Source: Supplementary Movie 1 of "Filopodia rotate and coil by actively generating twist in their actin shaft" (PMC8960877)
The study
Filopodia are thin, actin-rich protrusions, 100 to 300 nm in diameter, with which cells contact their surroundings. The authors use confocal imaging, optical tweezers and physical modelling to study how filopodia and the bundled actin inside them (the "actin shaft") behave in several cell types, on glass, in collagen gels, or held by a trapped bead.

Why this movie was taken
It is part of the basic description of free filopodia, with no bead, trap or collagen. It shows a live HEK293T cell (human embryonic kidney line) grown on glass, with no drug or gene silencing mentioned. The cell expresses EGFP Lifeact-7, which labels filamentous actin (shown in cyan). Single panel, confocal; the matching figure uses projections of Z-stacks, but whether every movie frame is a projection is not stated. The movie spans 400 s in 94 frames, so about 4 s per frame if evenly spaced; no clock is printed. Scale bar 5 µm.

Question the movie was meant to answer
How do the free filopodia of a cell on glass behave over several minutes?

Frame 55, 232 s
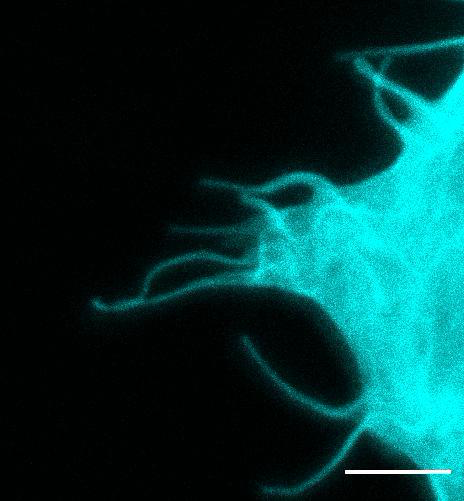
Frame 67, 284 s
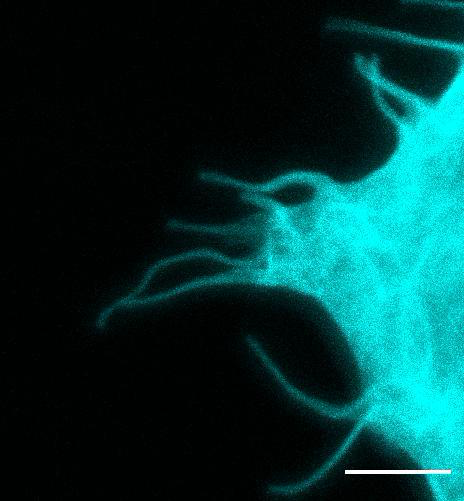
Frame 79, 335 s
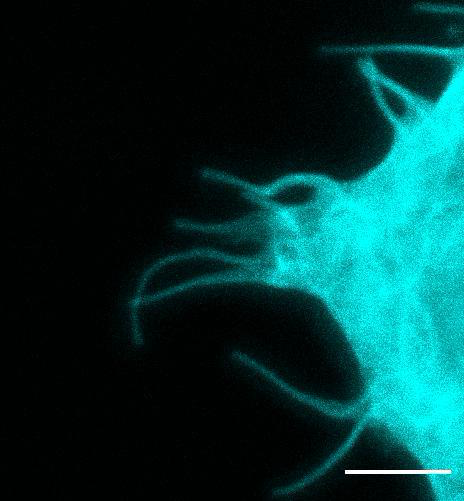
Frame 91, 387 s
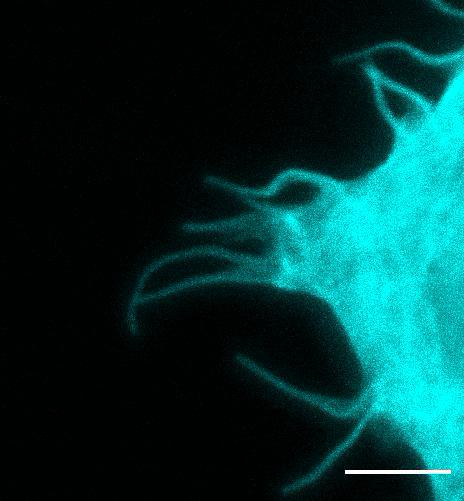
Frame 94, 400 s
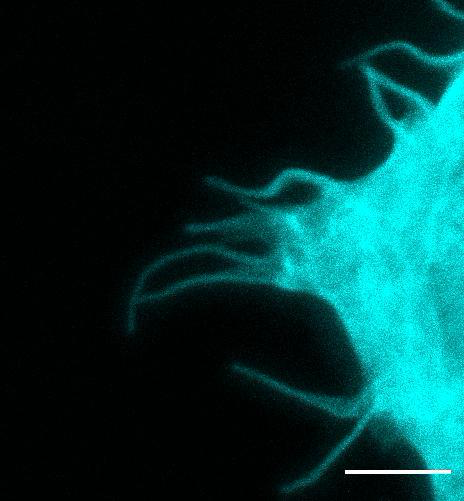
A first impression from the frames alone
Filopodium sweeps back and forth about every 110 s, then stays down against the upper pair and buckles into an S. Seen: the tip descends from about 202 s to a low point on the upper pair at 228-237 s. It swings back up by about 297 s, then descends again to almost the same low position at 340-353 s. This time it does not return. The outer part stays draped over the upper pair and a second, opposite bend forms nearer the cell within about 15-25 s and persists to 400 s. Known: a driven elastic rod whose tip is blocked can store twist or compression and then buckle. Inference: the sweep may be the projection of a roughly periodic conical motion driven at the root, and the neighbouring filopodia may act as a natural clamp that turns sweeping into coiling. The notes describe the swings and the buckle separately but not this link. There are only two cycles, and the first contact did not produce a buckle, so the link is tentative.

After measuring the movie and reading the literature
A swinging filopodium stalls over neighbours, then buckles
One thin actin-filled cell protrusion swung irregularly, crossed two neighbouring protrusions twice, and after the second of the two crossings stopped swinging and bent into a shortening S, but flat images cannot show whether it touched them or why it bent.

Filopodia swing, and the source paper argues that their actin core twists, so that resisted rotation makes the shaft buckle. Does this movie catch that when one filopodium meets its neighbours? The deciding tests, depth at the crossing and many blocked versus unblocked filopodia, cannot be run on a flat movie of one filopodium with two crossings.

What is seen: a filopodium rooted beyond the right edge crosses a shorter pair in frames 54-56, is free above it by frame 57, wanders, descends again and from frame 80 stays down. Its low points are 2.99 µm below the image top at 228 s and 2.97 µm at 340 s, but a dip without crossing at 275 s breaks any regular 110 s cycle. After frame 80 tip depth varies by only about 0.4 µm.

An S follows the arrest. Contour/chord is 1.00 in frames 75-79, 1.020 in frame 84 and 1.05-1.07 in the last frames, while the end-to-end distance falls from 6.46 to 5.59 µm. The onset is soft: the free shaft reached 1.016-1.019 in frames 69-71 and had a weak two-way bend in frame 69, so the S stands clear only from frame 86, four to six frames after arrest. Splices and stage drift are excluded. One untouched filopodium, scored the same way, stays less doubly curved.

Cause is untested. A lasting S followed one of two crossings. The tip withdraws in frames 85-87, just as the S grows; the root has been drifting, and the filopodium above changes slope in frames 85-86. Retraction or a shared disturbance at the root explains the data as well as contact does. The pair is not visibly displaced. In Movie 9 a filopodium on glass coils with no visible neighbour, though its tip hardly moves, so a held tip may matter more than neighbours. None of the four other movies opened shows the whole sequence.

The paper presents this movie as free sweeping, and its Fig. 1b overlay seems to end near frame 51, before the crossings. If that overlay truly spans 400 s, the interval is nearer 8 s than 4.3 s; frame order is unaffected. The general idea is in print: Fig. 4 ties helical buckling to rotation and contact with collagen, and Supplementary Fig. 1 shows coiling on glass. What remains is one possible example with filopodia as the obstacle. Fast 3D stacks of many crossing and non-crossing filopodia would decide it.

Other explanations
1. Retraction or root movement buckles the shaft regardless of the neighbours (35%). For: tip withdrawal from frames 85-87 is simultaneous with the clear S; contour shortens; the root descends; the filopodium above changes shape in frames 85-86. Against: body drift is negligible; the root descent began well before the S. 2. Spontaneous helical buckling that coincides with the crossing (25%). For: Movie 9 and Supplementary Fig. 1 show coiling on glass; weak S during free sweep in frame 69. Against: the untouched arc filopodium stays mostly single-curved, n = 1. Movie 9's tip is nearly stationary in projection, so a held tip may be the shared factor. 3. The tip passes over or under the pair and the arrest is only apparent in projection (5% alone; compatible with 1 and 2). 4. Splice or drift artefact: rejected.

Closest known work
Nearest, opened: PMC8960877 (source, substantial parts read). Same: rotation resisted by contact, then helical buckling and shortening. Differs: the resistance is collagen, a held bead or the membrane. Left as new: only a possible single example in which neighbouring filopodia are the obstacle. PMC5736583 (opened, passages only): growth cone filopodia rotate as a right-handed screw with helical motion and retraction; no contact-buckling in those passages. Not opened, abstract openings only: PMC3605414 (mechanical stability of filopodia with helical bundles), PMC3369929 (pivoting dendritic cell filopodia). Source reference 17 on HEK293 filopodia was not found in the search or opened.

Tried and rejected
Regular 110 s period: rejected (dip at 275 s, only two crossings). S onset fixed at frame 84: withdrawn, because frames 69-71 of the free sweep reach similar values. My earlier point that the S clearly precedes tip withdrawal: withdrawn, they are simultaneous within a frame or two. First ridge trace jumped onto the pair and a second flattened the root; replaced by a check. First control trace of the untouched filopodium failed; redone in a check, n = 1 and without its bent root. Upper-neighbour tracking is limited by the image edge. Movie 9 trace covers only the outer part, so the visible shape is relied on, not the score. Handedness and conical motion are not testable.

